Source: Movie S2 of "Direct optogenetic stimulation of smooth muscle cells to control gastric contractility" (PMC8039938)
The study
The authors use transgenic mice expressing the blue-light-gated cation channel ChR2, fused to eYFP, under the chicken-β-actin promoter. They study light stimulation of stomach smooth muscle in single cells, muscle strips and whole explanted stomachs.

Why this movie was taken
It illustrates the image processing used for calcium imaging. An antral smooth muscle strip from a ChR2 mouse was loaded with the calcium dye X-Rhod-1 (shown in grayscale), pinned in a dish at 37 °C and stimulated with a 50 ms blue light pulse. This recording is from before the gap junction blocker carbenoxolone (CBX) was added. Left: original video. Right: the same video after numerical motion stabilization. Red, green, blue and yellow dots mark tracked tissue segments; darker dots mark their original positions. The camera ran at 50 Hz and analysed clips cover the first 15 s after the pulse; the timing of this file's frames and the scale are not stated.

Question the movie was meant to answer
How do tissue segments move during the recording, and how do their positions compare between the original and the processed video?

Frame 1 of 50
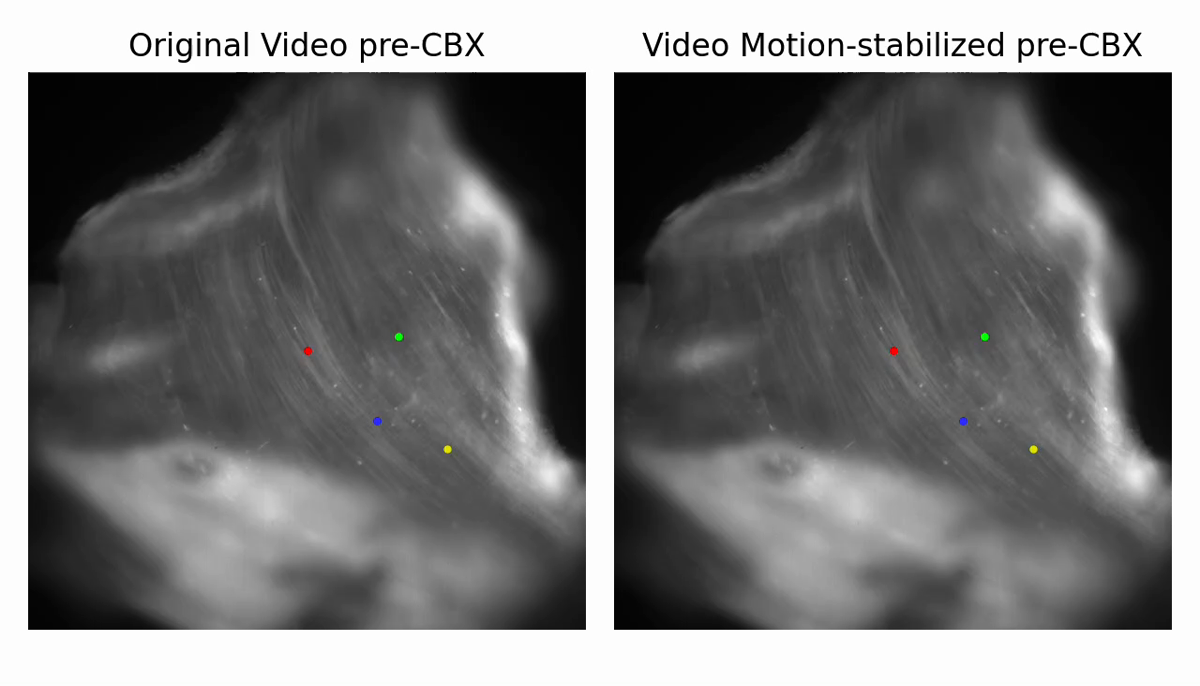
The strip is a sheet of antral smooth muscle, its long spindle cells packed into parallel bundles that appear as fine striations curving through the tissue. In stomach generally, interstitial cells of Cajal generate slow waves that spread into the muscle through electrical coupling. Depolarisation opens L-type calcium channels, and calcium-calmodulin activates myosin light chain kinase, so the cells shorten and bundles pull on their neighbours. Here ChR2 offers a way around the pacemaker: a 50 ms blue pulse should let cations into the muscle cells, depolarise them and trigger calcium entry. X-Rhod-1 reports that calcium rise, and the later CBX comparison asks how much the response depends on gap junctions. Because contraction carries tissue across the camera's view, calcium can be followed in the same cells only if their movement is removed.

The muscle is now in its reference configuration: all four tracked segments sit on their starting marks, in matching places in both versions, so no displacement has yet been recorded. This does not prove full relaxation, since resting tone or spontaneous activity cannot be judged from one frame, nor can pulse timing. The brighter margins probably reflect thicker, folded or more heavily loaded tissue; without a time course, they cannot be read as higher calcium.

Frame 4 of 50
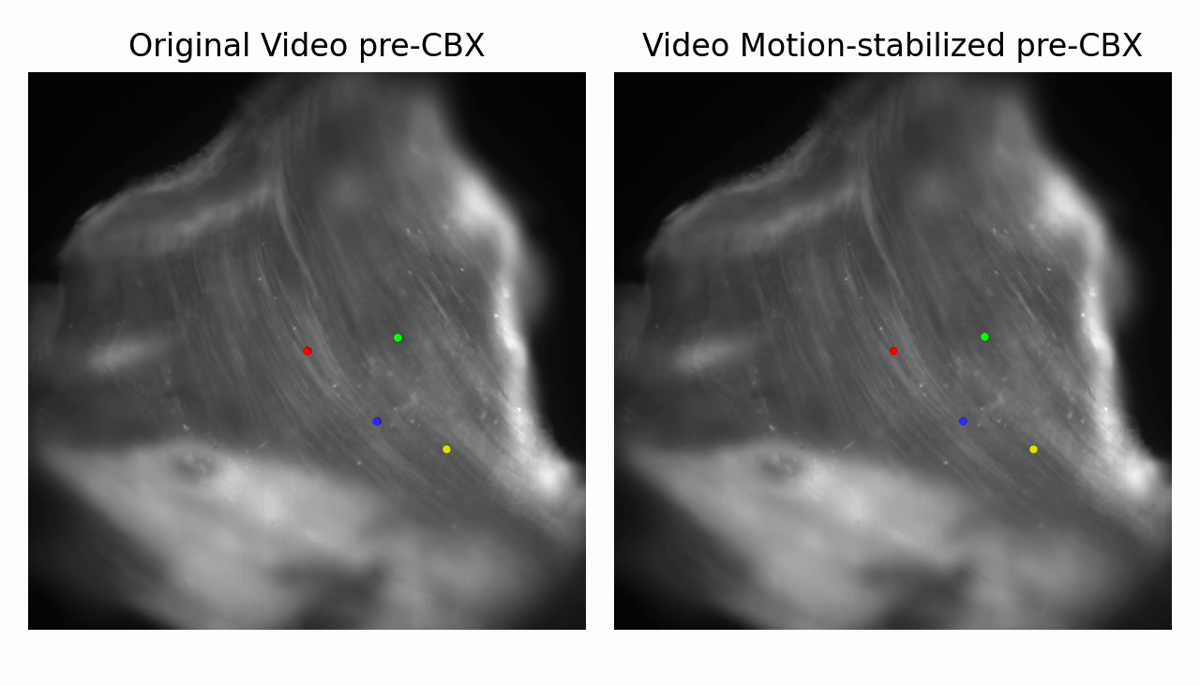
The muscle has begun to move and to brighten together. In the original recording, the bright lateral margin leads, bending inward by about twice as much as the tissue around the tracked segments. The two segments nearer the margin take one tracking step away from it, and the two in the central bundles follow one frame later, so all four are now slightly off their marks. The broad bright fold hardly moves. In the stabilized version all four stay in place.

Movement that is largest at the margin and almost absent at the fold is not drift of the whole strip. It means the tissue is deforming, as it would if muscle had begun to shorten and drag its neighbours, though the displacement is still tiny. X-Rhod-1 fluorescence in the central muscle has risen by about 1% of its displayed brightness, too little to judge by eye, while the fold stays level. This fits early calcium entry. Tissue crowding or a focus change could add to it, and with the pulse unmarked, neither change can yet be tied to the light.

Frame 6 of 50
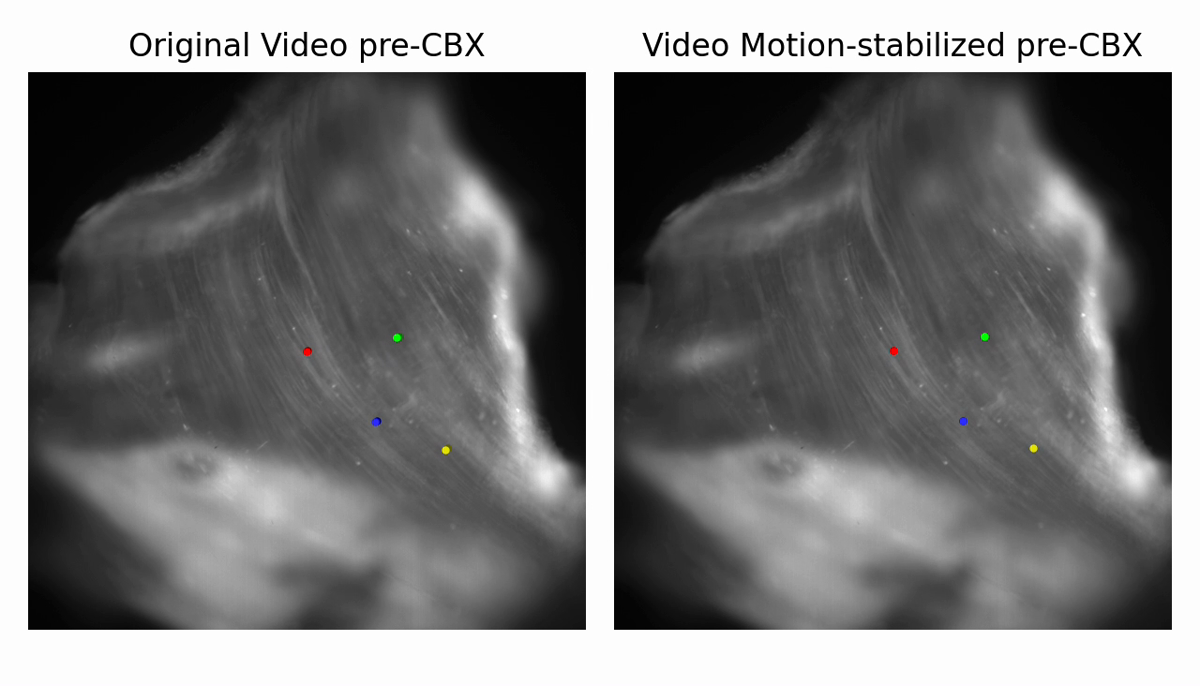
The muscle's displacement is growing everywhere except at the fold, so a sustained pull is now more likely than tracking error. In the original recording, all four segments have moved further from the lateral margin and slightly toward the broad bright fold; the two nearer the margin have roughly doubled their offset, and the original marks begin to show behind the segments. The margin itself has moved about twice as far as the segments. All four stay near their marks in the stabilized version.

The margin is therefore closing on the central bundles, and the muscle between them is being compressed sideways. That gradient argues against slow shift of the whole strip, which would carry all parts equally, and for a real contraction somewhere in the tissue. It does not show which cells shorten, because bundles can also be towed through shared connective tissue. X-Rhod-1 keeps brightening, by about 2% in the central muscle with no rise in the fold. A change in lamp output would have raised both, so a calcium rise in the muscle is probable, with some help from crowding of dye as tissue is squeezed.

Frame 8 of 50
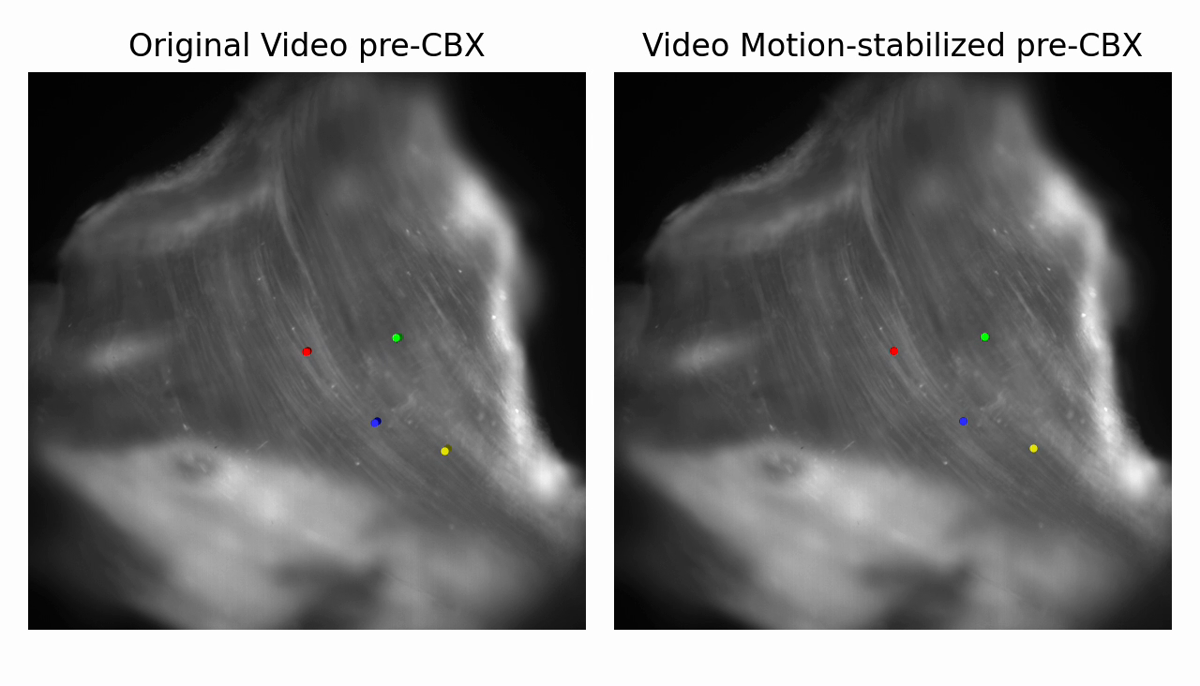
The muscle is contracting more strongly and its X-Rhod-1 signal is climbing with it, now nearly 3% above the start in the central muscle and more toward the lateral margin, while the fold stays level. In the original recording, all four segments move further from the margin and toward the broad bright fold, and original marks show clearly behind the segment nearest that fold and the one beside it, closer to the margin. The central segment farther from the fold lags. The margin has travelled about twice as far as the segments, so the muscle narrows.

The direction is informative: the tissue moves mostly across its visible bundles, and narrows across them by almost 1% while hardly changing length along them. Simple tightening of these curved bundles should draw them toward the inside of their curve and thicken them sideways, yet they move outward and narrow. Shortening at the margin, or in a differently oriented layer beneath, therefore probably fits better. The brightening persists in the stabilized version, where all four segments hold to within about a step, so it is not simply tissue sliding past fixed points; it probably reflects calcium, partly inflated by crowding of dye.

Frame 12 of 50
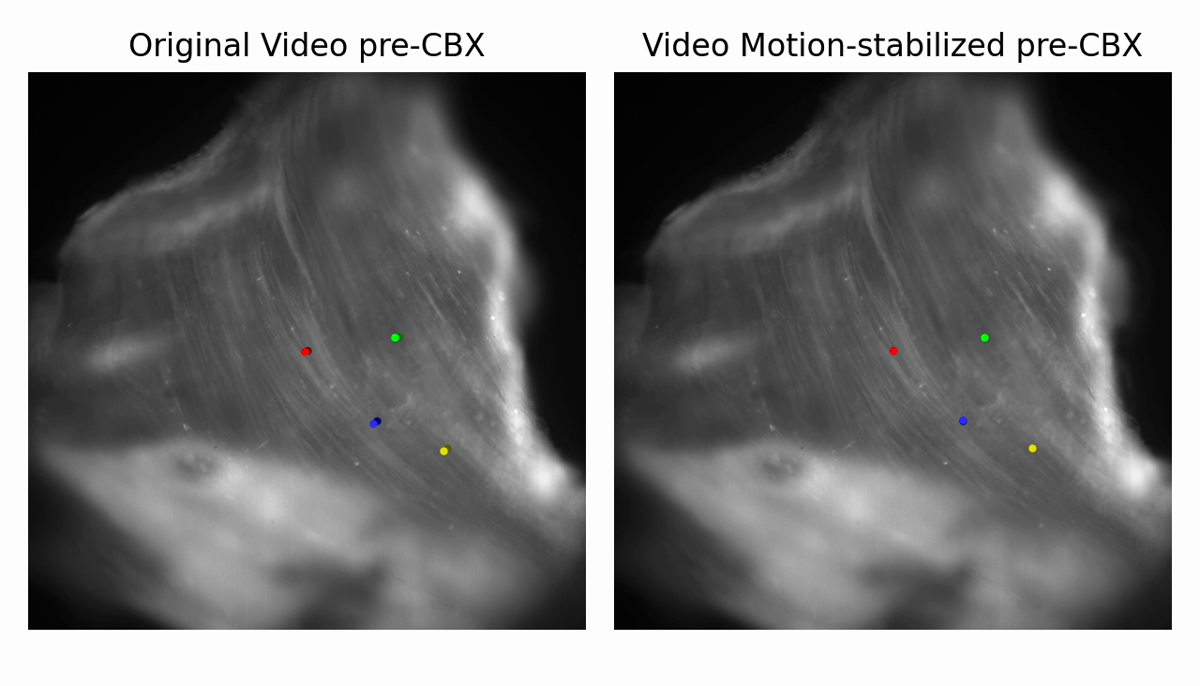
The contraction is slowing toward its limit. In the original recording, all four tracked segments take one more step away from the lateral margin early in this interval, then hold without returning, while the margin itself is still bending inward. Three segments are displaced by almost the same amount, and the central segment farther from the fold still lags. The fold has scarcely moved, so this is deformation of the muscle, not sliding of the strip: it has narrowed by about 1% across its visible bundles without clearly shortening along them.

A stall does not mean the cells have relaxed. In a pinned strip, pull from active muscle may come into balance with elastic connective tissue and the pins, so force could persist with little movement. X-Rhod-1 supports that reading: fluorescence in the central muscle is now a little over 3% above its start and is levelling off too, with no rise in the fold. Compression could explain only part of this if the dye signal follows local crowding, so calcium is probably raised. The trigger remains unproven because the pulse is not marked. In the stabilized version the segments stay within about a step, although the bright margin still moves.

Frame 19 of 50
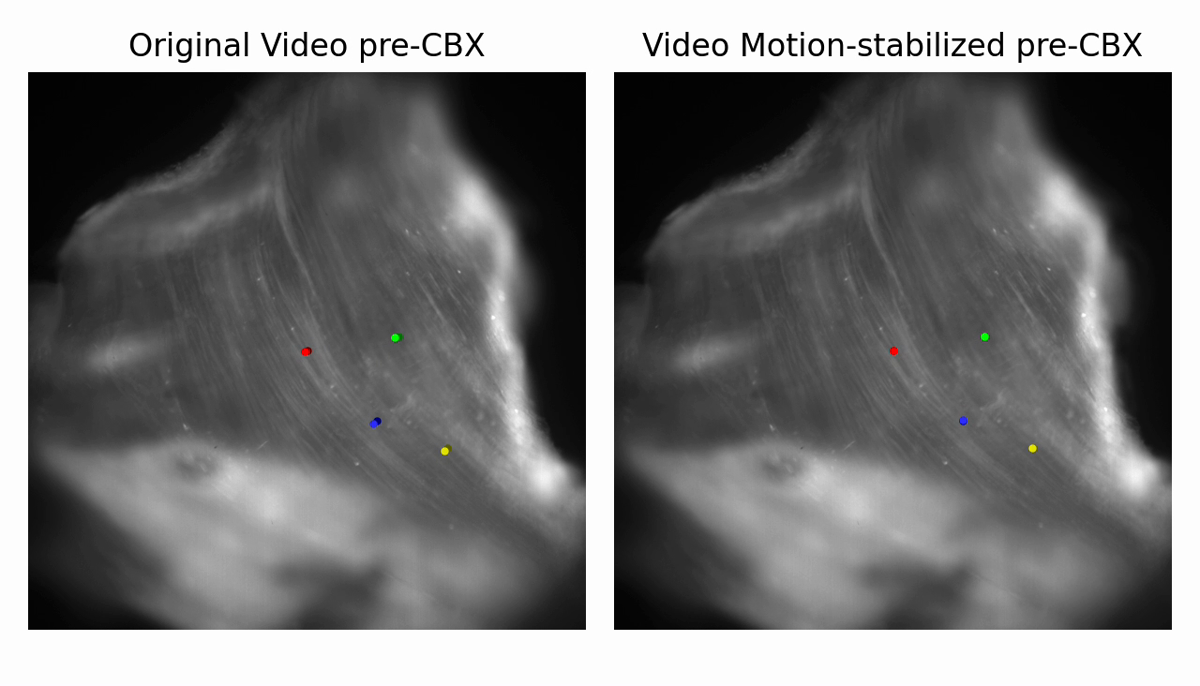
The contraction reaches its peak in the middle of this interval and starts to ease before the end. In the original recording, most segments hold their offset, but the segment nearest both the fold and the lateral margin ends one tracking step back toward that margin. This small step is not isolated: the tissue around all four segments, and the margin itself, have begun the same slight return, giving back up to about a tenth of their displacement.

The peak and early return weaken the idea of steady drift, and fit a pull that balanced against elastic tissue and pins and is now beginning to fade. X-Rhod-1 follows the same course: fluorescence in the central muscle levels at just over 3% above its start, then slips slightly, while the fold stays flat. A calcium rise that plateaus and begins to fall would explain both changes. Some of the signal could still come from tissue thickening or a change of focus, and nothing here shows that light began it. In the stabilized version the central segments stay within about a step through the peak.

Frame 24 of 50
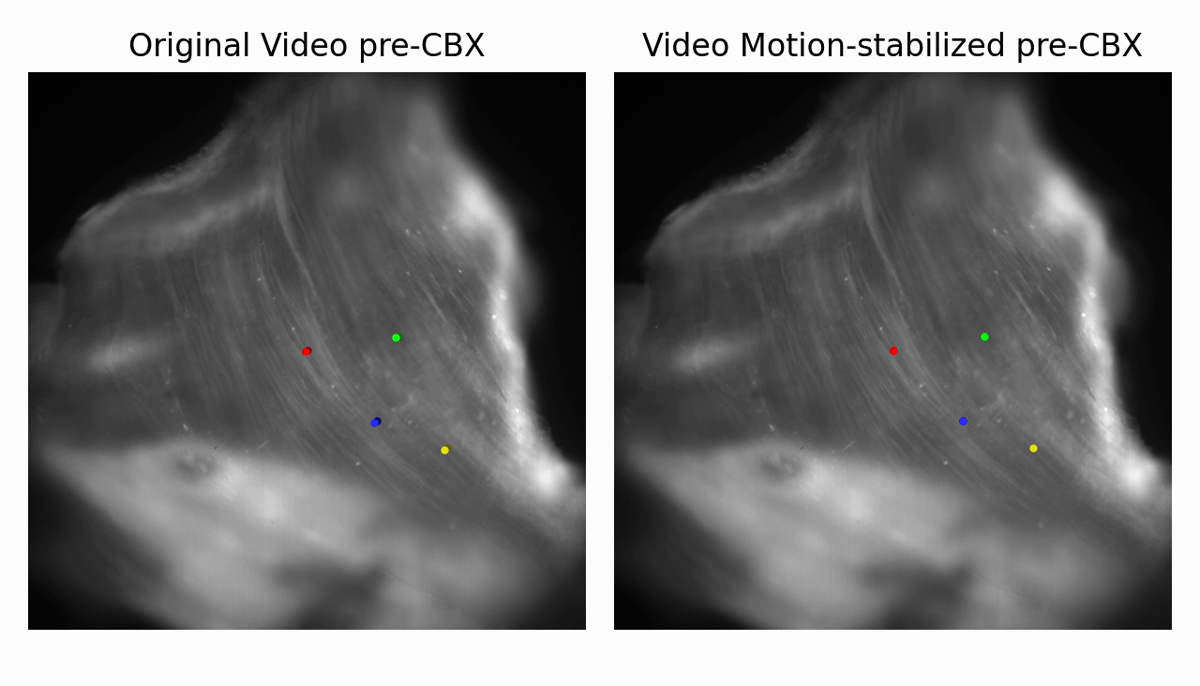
The muscle is now relaxing. In the original recording, all four tracked segments step back toward the lateral margin or toward their starting marks and keep the change. The tissue around them has given back about a quarter to a third of its displacement, and the margin, which moved most, about a third. All segments still sit clearly off their marks. The hint of return noted at the last frame is therefore a shared recoil, and the sideways narrowing of the muscle eases with it.

Elastic tissue and pins are probably drawing the strip back as an active pull fades. In smooth muscle generally, relaxation is slow, since calcium must be cleared and myosin light chain dephosphorylated. X-Rhod-1 agrees: fluorescence in the central muscle has dropped to about 2.4% above its start, while the fold remains level. Because brightness and deformation fall together, the trace alone cannot say how much is falling calcium and how much is the tissue thinning again. Completed passive settling would predict neither change. The stabilized segments stay within about one step of their positions.

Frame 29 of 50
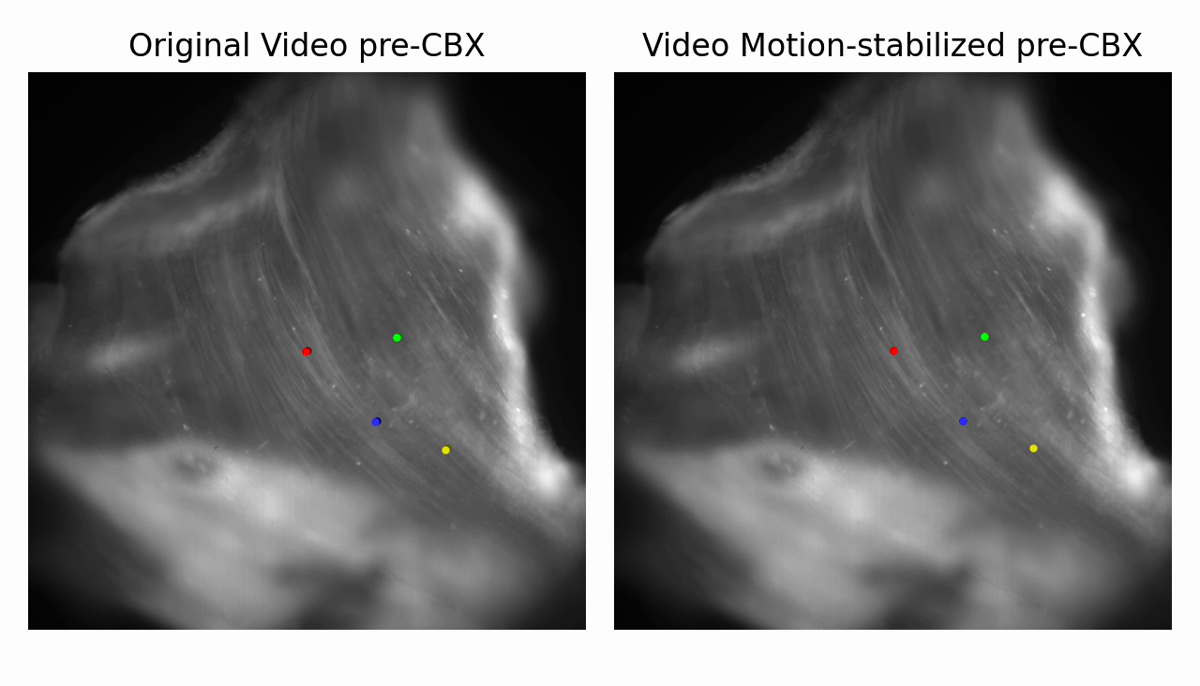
The muscle keeps relaxing and has now given back about half of its displacement, with the lateral margin somewhat ahead of the segments. In the original recording, the segment nearest the fold and the one between fold and lateral margin step back toward that margin first. The remaining segment near the margin follows late in the interval, and these small changes persist. The central segment farther from the fold shows no further step, and all four are still off their marks.

Movement back along roughly the outward path weakens completed passive settling and favours a temporary pull that is fading, with stretched connective tissue and pins probably restoring the strip. The return is slower than the initial displacement, as gradual cross-bridge detachment would allow, but viscous tissue could also slow it. X-Rhod-1 has fallen to a little under 2% above its start in the central muscle, so calcium is probably declining alongside force; neither change identifies light as the trigger. The stabilized segments hold still while the original ones move back, so the correction also handles this return in the central muscle.

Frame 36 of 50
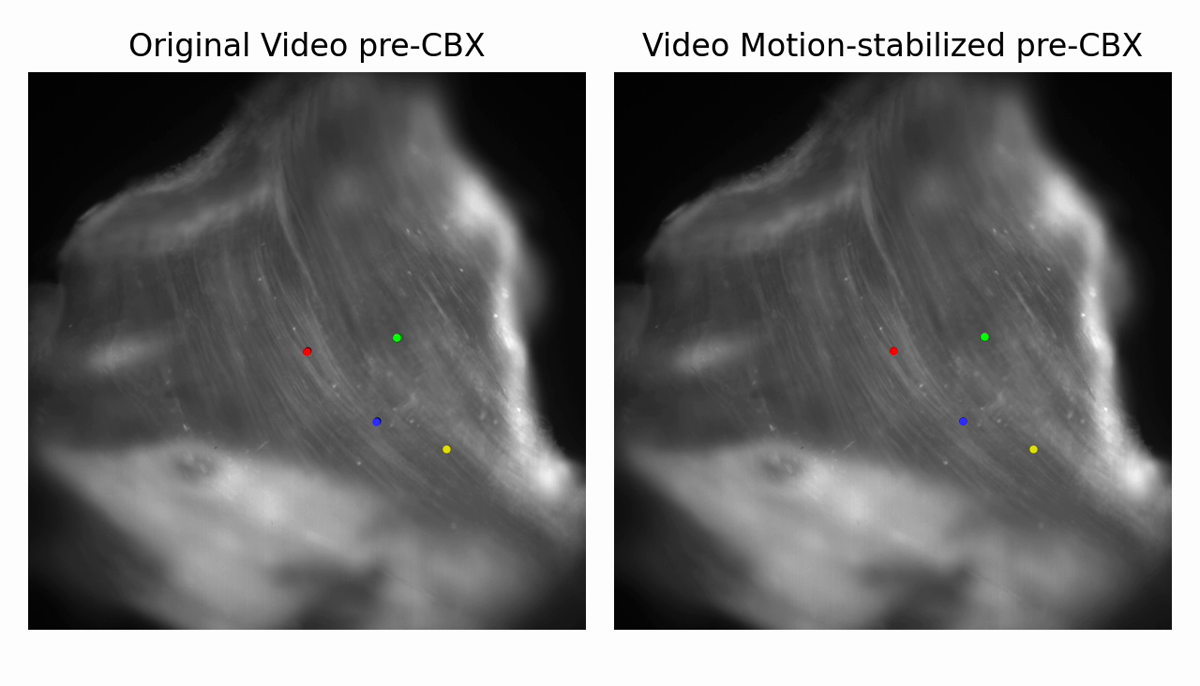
The muscle keeps recoiling, slowly and still incompletely, and the return now includes the central segment farther from the fold, which steps back toward the lateral margin early in the interval. In the original recording, the segment nearest the fold and the one between fold and margin follow later, and the changes persist. The remaining segment near the margin takes no step and is now among the least recovered, still about two tracking steps from its mark, although the tissue around it is creeping back too. About 30% of the peak displacement remains.

This shared return supports a fading pull, with elastic tissue restoring the strip, over tracking jitter. The staggering itself may only reflect when each small motion crosses a tracking step, so it does not show a relaxation wave. The residual offset could mean lingering cross-bridge tension or viscous lag. X-Rhod-1 in the central muscle has fallen to just over 1% above its start, in step with the movement, which fits calcium being cleared as force declines. The stabilized segments hold to within about one step.

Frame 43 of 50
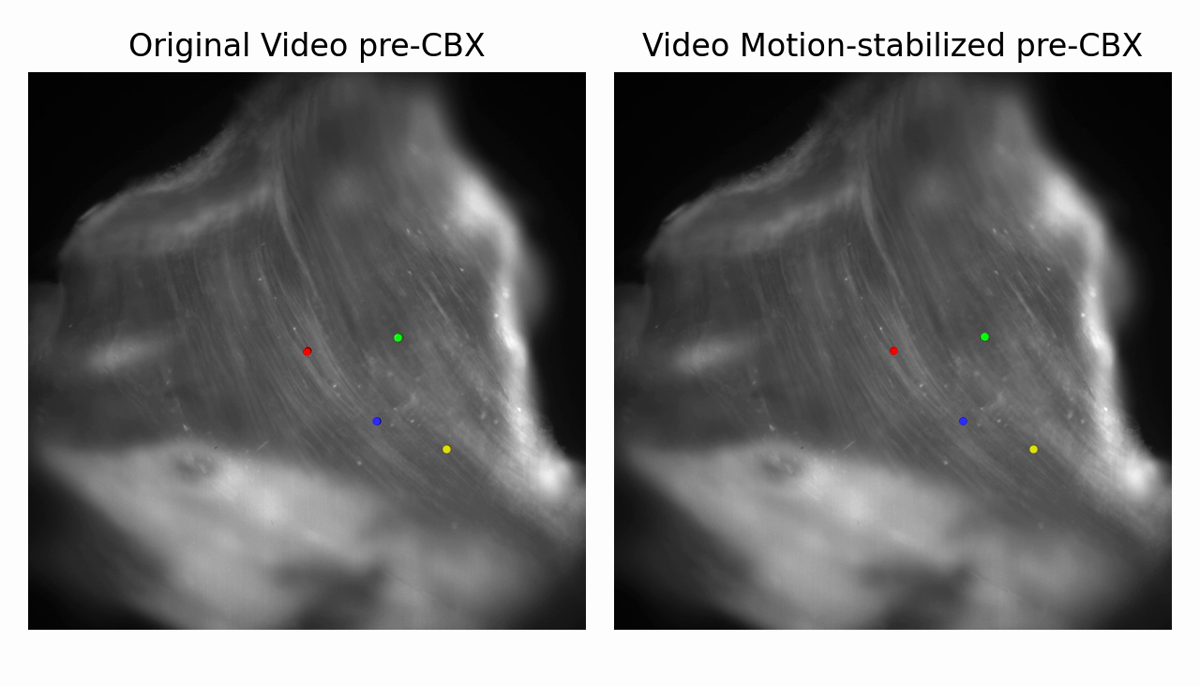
The muscle's recoil is fading and its position is close to settling. In the original recording, the segment near the lateral margin and farther from the fold takes one more tracking step toward that margin early in the interval and stays there. The segment nearest the fold also shows slightly less of its original mark, while the other two barely change.

What remains is a small offset, about a fifth of the peak, in the same direction as the original pull and shared by all four segments. It is slightly larger at the margin, which moved most. Bundles may keep some tone, or stretched connective tissue may be relaxing slowly. A slight passive repositioning between the pins would leave a similar offset, so near-complete return does not prove that the cells have fully relaxed. X-Rhod-1 is also almost back, with the central muscle within 1% of its starting brightness, so the dye signal and the mechanical cycle have risen and fallen together. The stabilized segments hold their positions.

